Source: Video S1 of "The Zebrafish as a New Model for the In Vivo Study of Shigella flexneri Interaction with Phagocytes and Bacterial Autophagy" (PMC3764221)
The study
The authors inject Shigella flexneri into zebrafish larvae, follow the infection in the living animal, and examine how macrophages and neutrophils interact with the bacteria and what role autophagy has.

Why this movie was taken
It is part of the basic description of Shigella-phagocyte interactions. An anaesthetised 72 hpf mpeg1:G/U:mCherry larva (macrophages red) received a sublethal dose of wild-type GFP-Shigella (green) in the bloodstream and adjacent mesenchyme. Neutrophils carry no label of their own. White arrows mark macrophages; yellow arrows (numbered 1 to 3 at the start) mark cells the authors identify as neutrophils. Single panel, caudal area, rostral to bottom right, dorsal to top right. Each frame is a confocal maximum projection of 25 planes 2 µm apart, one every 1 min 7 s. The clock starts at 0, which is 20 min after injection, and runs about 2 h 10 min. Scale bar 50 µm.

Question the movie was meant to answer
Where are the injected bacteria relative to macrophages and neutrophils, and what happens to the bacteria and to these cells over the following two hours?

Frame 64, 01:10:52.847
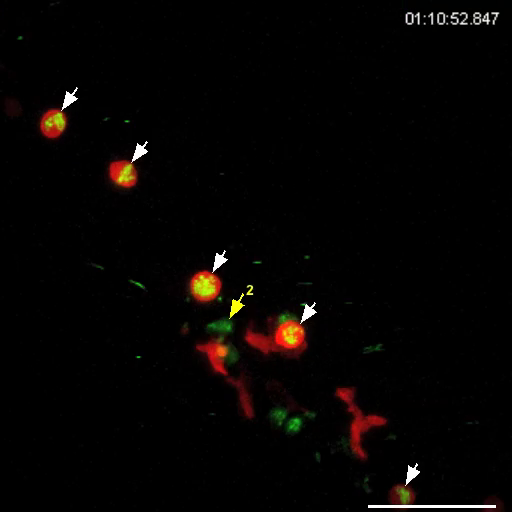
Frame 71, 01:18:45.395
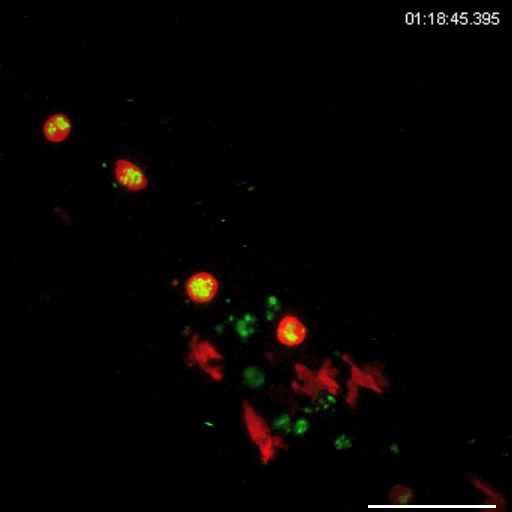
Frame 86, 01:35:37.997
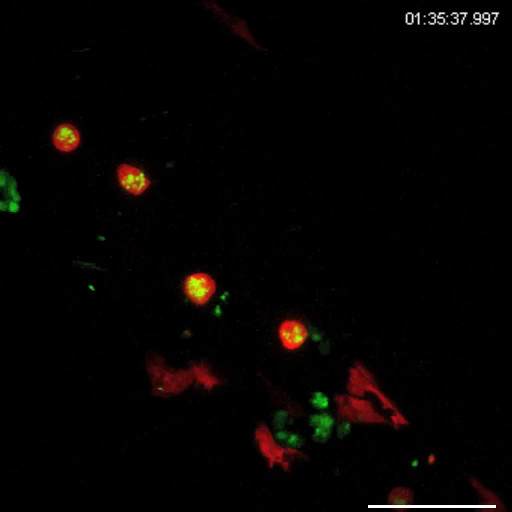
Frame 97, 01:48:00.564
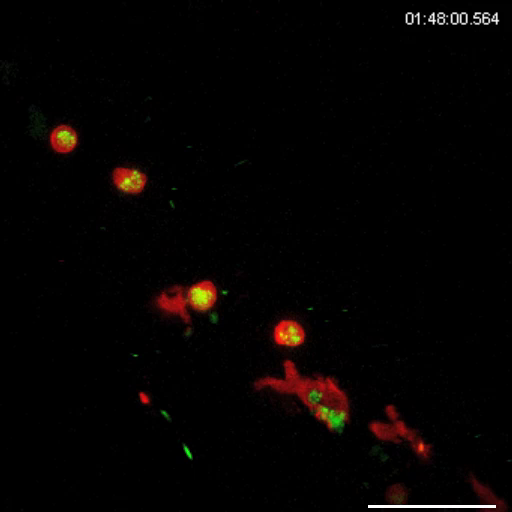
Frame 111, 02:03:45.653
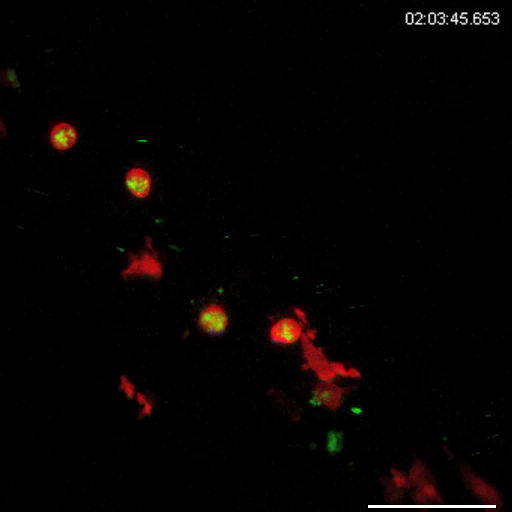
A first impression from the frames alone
Swarm-like gathering of laden neutrophils, then macrophage covering and partial dispersal. Seen: two GFP bodies stay fixed from about frame 30. From about frames 70-86 several mCherry-negative GFP cells join them, including probable neutrophil 2. Lightly loaded macrophages surround the group and spread across it by frame 93, then GFP bodies re-emerge or leave. Known: neutrophil swarms form around dead cells in zebrafish, and macrophages elsewhere can cover a damage site and limit swarming. Inference: the fixed bodies may be dying laden neutrophils that seed a small swarm, with macrophages acting to end it rather than to eat it. No signal or death marker is visible, and projection overlap could mimic covering.

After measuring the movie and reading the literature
Neutrophils briefly cluster, then macrophages overlap them
In one cluster in one Shigella-infected fish larva, several bacteria-filled, unlabelled cells (probably neutrophils) gathered for about 20 minutes beside two parked ones; macrophages, already close by, then overlapped the group in the image for some 15 minutes, and most of its green signal was later gone, for reasons the film cannot show.

What the film cannot test comes first. The cells called neutrophils are unlabelled, there is no death dye, every image is a projection, and nothing was perturbed. Everything below rests on one cluster in one larva.

Two green, mCherry-negative bodies appear at frames 29-30 beside a macrophage and barely move for about 40 minutes. The authors mark them as neutrophil in the 1:11 panel of Fig. 3A. From about frame 69 other bacteria-laden, mCherry-negative cells arrive from two sides. Green area rises from 74 to 181 µm², and two bodies become five to seven by eye. For about 15 frames this is the densest green spot in the field. The neighbouring round macrophage stays put, so it is not drift.

Covering is also visible. At frames 94-98 red overlies 63% of the green; only 1% of other frames would do so at the same place. The excess is clear at frames 89-98, weak to 104, then gone. Green area falls from 219 to 46 µm², rebounds as a motile cell emerges, and ends near 30. Some puncta remain in or against a rounding mCherry cell. Engulfment, departure and loss of GFP cannot be separated.

Several measurements oppose a swarm that macrophages end. Both seeds (2 of 2) move about 6 µm once others come, so they do not behave as inert corpses, though they could be pushed. Macrophages are already abundant at frames 66-72, before the green peak, although the lag correlation is too weak to prove order. They had touched the pair earlier. Movement toward the site is slight, matched by 3% of other sites, and tracks during the covering run inward. Green areas of similar order occur elsewhere earlier.

Of three other movies with labelled macrophages, one, S3, shows a partly similar sequence, with little overlap excess and bursting macrophages as an added green source. S5 does not, nor do the sampled frames of S2.

Fig. 3A shows the pair but not the gathering; the text read does not describe it. Fig. S3 shows that infected cells die and leukocytes take up debris in this model, but not here. Pioneer-centred wound swarms, macrophage cloaking (review), receptor-driven dispersal and macrophage uptake of particle-laden neutrophils are known. I read this as ordinary gathering and clean-up (about 55%), chance crossing being the main rival.

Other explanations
1. Chance crossing of patrolling phagocytes in a crowded strip, covering only by projection: about 0.27. For: maximum projection of 25 planes; green densities of similar order elsewhere earlier; weak directionality; n = 1. Against: this was the densest place in the field for about 15 frames, and overlap exceeds both spatial and temporal controls.
2. Pioneer-seeded swarm ended by macrophage cloaking (first reader): about 0.08. For: parked seeds, later gathering, later covering. Against: the pair recruited nobody for about 40 min; 2 of 2 seeds moved once others came; macrophages were present before the green peak and had touched the pair before; tracks during covering are inward, not outward; no death marker.
3. Remains of a burst infected macrophage rather than neutrophils: about 0.08 as the whole account; about 0.25 as a contributor to the two seeds, since an infected round macrophage at the left is seen at f28 and replaced by green bodies over f29-33, and S3 shows bursting macrophages feeding such clusters.
4. Drift, splice or bleaching artefact: about 0.02.

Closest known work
NEAREST OPENED: PMC8298094 (passages). In wounded zebrafish, swarms form round a rounded, non-motile pioneer neutrophil that releases chromatin. Same: parked cell, later convergence. Differs: wound, labelled neutrophils, release seen; here bacteria, unlabelled cells, seeds that later move, no release seen.
PMC9038224 (review, passages): resident macrophages cloak micro-lesions and so prevent attractant gradients (Uderhardt 2019; primary paper not found openly); receptor desensitisation also ends swarms. Differs: cloaking there pre-empts; overlap here follows.
PMC6856356 (passages): zebrafish wound neutrophils cluster via Cxcr1 and disperse via Cxcr2, an account of dispersal that does not invoke macrophages.
PMC6746390 (passages): zebrafish macrophages efferocytose whole bead-laden neutrophils, and neutrophils pass conidia to macrophages. Same cell pair; differs in cargo.
PMC7289964 (review, passages): no such event in the passages returned.
PMC7372224 (abstract only): wound swarms need calcium/LTB4 signalling.
LEFT AS NEW: only one undescribed instance, in Shigella infection, of gathering followed by macrophage overlap; no new mechanism.

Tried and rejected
Centroid trackers for the pair drifted and were replaced by spot linking. Two of four drift references hopped; one stable one was used. The strict spot detector undercounted and the loose one counts puncta, so area is the main measure. Directionality was weak and post hoc, and inward during supposed dispersal. Red dips at GFP bodies, as a sign of phagosomes, were inconsistent. Red-green lag correlation was weak, so my earlier stronger statement that macrophages lead was softened. S2, opened late, was judged by eye on 20 frames only.

